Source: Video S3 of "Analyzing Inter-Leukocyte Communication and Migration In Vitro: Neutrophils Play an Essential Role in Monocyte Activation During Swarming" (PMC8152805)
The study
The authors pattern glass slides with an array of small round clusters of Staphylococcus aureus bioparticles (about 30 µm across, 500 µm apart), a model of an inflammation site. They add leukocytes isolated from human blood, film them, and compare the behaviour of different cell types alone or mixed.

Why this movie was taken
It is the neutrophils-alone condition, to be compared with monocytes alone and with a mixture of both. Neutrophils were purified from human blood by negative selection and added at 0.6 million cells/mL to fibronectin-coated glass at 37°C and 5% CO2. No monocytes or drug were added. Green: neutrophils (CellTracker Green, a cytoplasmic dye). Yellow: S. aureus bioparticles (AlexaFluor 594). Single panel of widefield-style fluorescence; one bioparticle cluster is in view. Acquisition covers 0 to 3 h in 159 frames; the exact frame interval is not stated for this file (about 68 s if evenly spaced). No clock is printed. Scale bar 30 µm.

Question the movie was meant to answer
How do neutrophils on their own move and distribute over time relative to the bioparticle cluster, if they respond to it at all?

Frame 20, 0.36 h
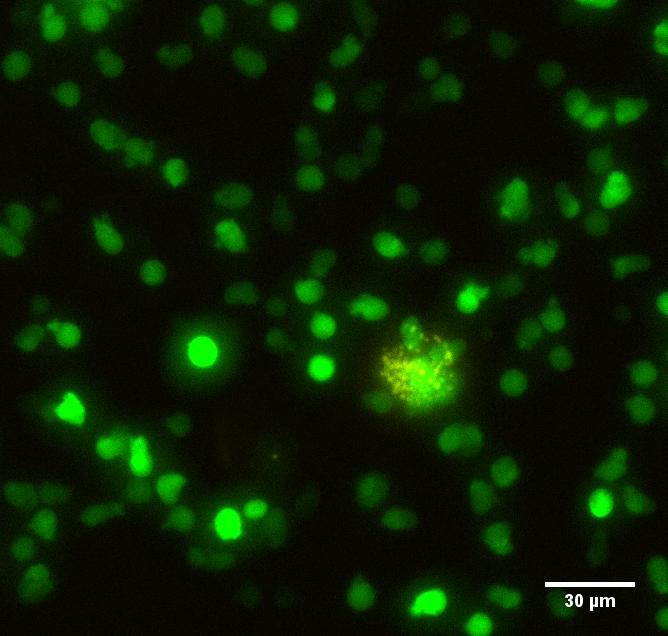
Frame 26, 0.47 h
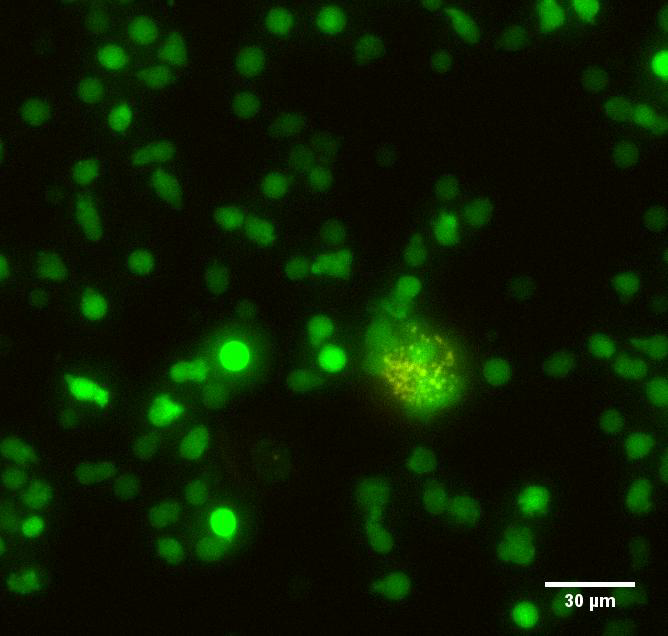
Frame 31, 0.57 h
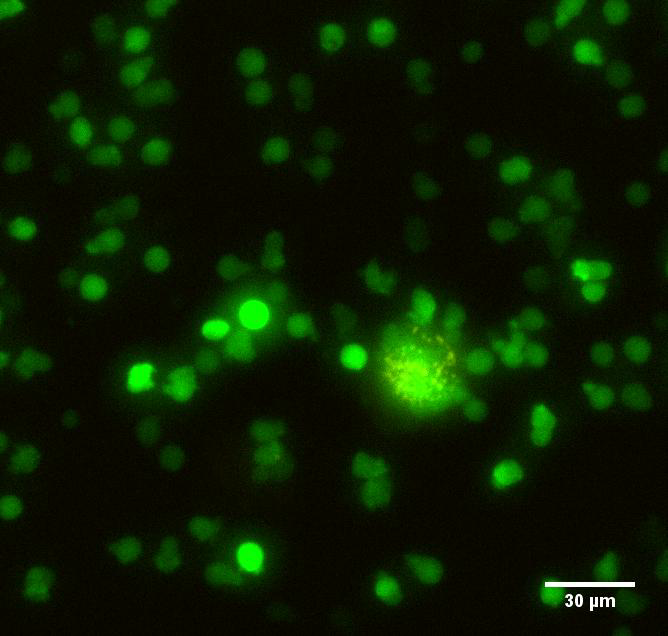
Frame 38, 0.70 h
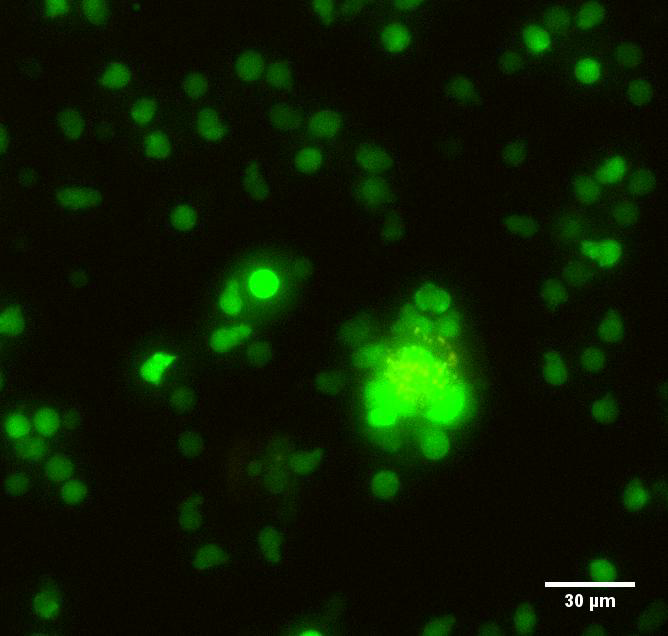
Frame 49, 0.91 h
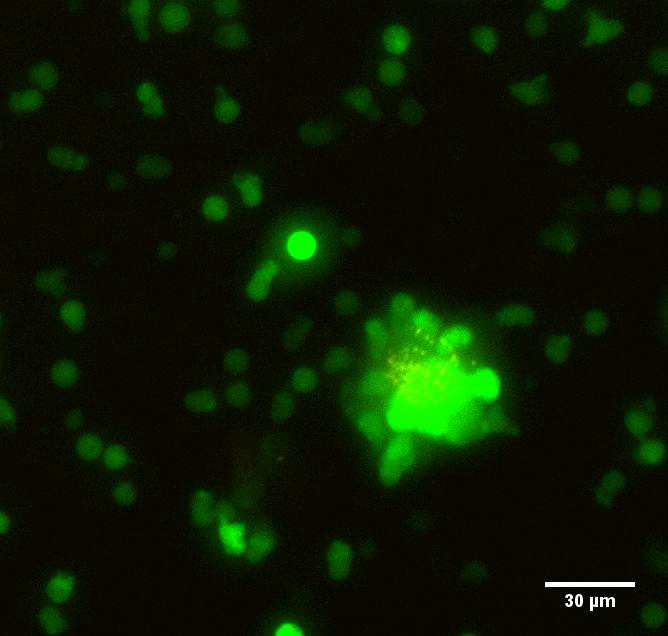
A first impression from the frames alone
Switch-like ignition: a thin cell layer becomes a thick swarm within a few minutes. Seen: at 0.57-0.59 h particles remain readable through a thin, diffuse CellTracker layer with separate cells around it; by 0.68-0.70 h the patch carries a tall, near-saturated lobed mass, after more than half an hour of ineffective visits. Inference: a threshold, such as a critical number of engaged cells, may convert random retention into positive feedback. A chance arrival of one group from the right is the simpler alternative.

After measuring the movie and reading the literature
Steep but ordinary onset of a neutrophil swarm
On the one patch of bacterial particles in this film, white blood cells pile up quickly about 35 minutes in, while nearby cells start moving toward the patch; this looks like the recruitment phase of swarming that the source paper already describes, made to look more abrupt by image saturation, and a true on-off threshold was not tested.

What cannot be said comes first: one patch per movie cannot test a critical number of cells, and nothing here tests chemical feedback.

The surge is real in this one patch. In frames 31-38 (about 0.57-0.70 h) bright area grows from 502 to 1074 µm² and integrated dye from 43 to at least 64 cell equivalents. There is no splice or stage jump.

It is less switch-like than described. Cells stay on the patch from about frame 14, another step comes at 26-28, and growth continues to frame 50; going from 25% to 90% of the early plateau takes about 26 minutes. Saturation sharpens the picture: the largest seven-frame gain is 38% of the plateau at a low threshold and 81% at a near-saturated one, and at the two lowest thresholds it does not start at frame 31. Fits to integrated dye do not prefer a switch.

Nearby cells show no net inward motion in frames 14-27 and 2.14±0.59 µm per frame in 32-41. Letting the window float, the peak still starts at frame 31, and 1-2 of 102 decoy centres match it. Motion comes from above-left and below, though some sectors show none. Grouped chance arrivals remain possible: single arrivals give p=0.003, fours p=0.16. Gain also drops sharply in frames 38-45. I favour directed recruitment, not proven.

In Video 5, neutrophils mixed with monocytes show an inward peak from frames 43-47, matched by 0 or 1 of 153 decoys, after a layer had already formed. Its area grows gradually, and another measure of its neutrophil signal gains most at frames 78-81. In Video 1 covering begins at about 18-22 min and builds over some 15 min. Thus lag and growth repeat in 2 of 2 movies, an equally steep jump in 0 of 2. Monocytes alone form no swarm.

The source paper already describes scouting followed by exponential recruitment, and plots an inward surge (Fig 2C) and a swarm-area curve with lag, rise and plateau (Fig 3C). The threshold idea is also in print: relay theory proposes a critical mass for swarming, and zebrafish work cites a critical threshold of clustering. What is left is a per-patch delay seen in two patches, which many clusters would be needed to interpret. This is ordinary swarming, and the score is low.

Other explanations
1. Chance arrival of a group that sticks (about 12%). For: batches of 4 or 8 give p=0.16 and 0.42; a group does touch the right side at frames 31-33. Against: 1-2 of 102 decoys match the inward peak; motion comes from more than one side; the brightness gained in 31-38 lies mostly on the lower and lower-left side, although its place on the patch does not prove where the cells came from.
2. Clipping and haze as the sole cause (about 3%; as a contributor, shown). For: share rises from 0.38 to 0.81 with threshold. Against: low-threshold area and integrated signal also rise.
3. A true critical-occupancy switch beyond ordinary feedback (about 5%). For: in 2 of 2 tracked patches the peak of inward motion follows a layer already retained. Against: staircase growth, gradual growth in Videos 5 and 1. Untested.
4. Splice, stage jump or refocus: splice and jump rejected; slow focus change is not separately excluded.

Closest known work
PMC8152805 (source, opened): same assay and movie; reports lag, inward surge and exponential recruitment. Single-patch timing and occupancy at onset are not analysed in what I read.
PMC7781602 (opened): nearest to the reader's inference. Relay theory with threshold activation; proposes a 'critical mass' of cells that may decide a full swarm, and says small colonies can fail to incite one, citing Reátegui 2017. Differs: theory compared with migration data, not patch growth.
PMC7372224 (opened): cites a critical threshold of initial clustering that correlates with later swarming; zebrafish wounds.
PMC7184738 (opened): target-size threshold and sigmoid dependence of fungal control on neutrophil number.
PMC10777075 (opened): S. aureus particle chip; describes amplification from few cells.
PMC8298094 (opened): pioneer, initiation, aggregation in zebrafish. PMC9038224 and PMC9576560, opened: feedback and LTB4.
Reátegui 2017 was not found and not read.
Left as new: only the per-patch delay between retention and the inward peak, in 2 patches.

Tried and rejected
Splice and stage jump: none found. Curve fits do not decide between switch and steady growth. Constant-rate arrivals: single cells p=0.003, pairs 0.03, fours 0.16, eights 0.42, so grouped arrival is not rejected. First decoy test used windows chosen after viewing; repeated with floating windows, where the result weakened from 0 of 102 to 1-2 of 102. First automatic centres for Videos 4 and 5 were off and were redone; the Video 5 tracking used a centre set by eye from the cropped frames. Dim second spot at lower left: green varies 14-54 with no swarm, but it has little particle signal, so it is a weak control. Videos 1 and 4 were not tracked. A statement in my first draft that the surge came after about half the patch was covered was not measured and is withdrawn.

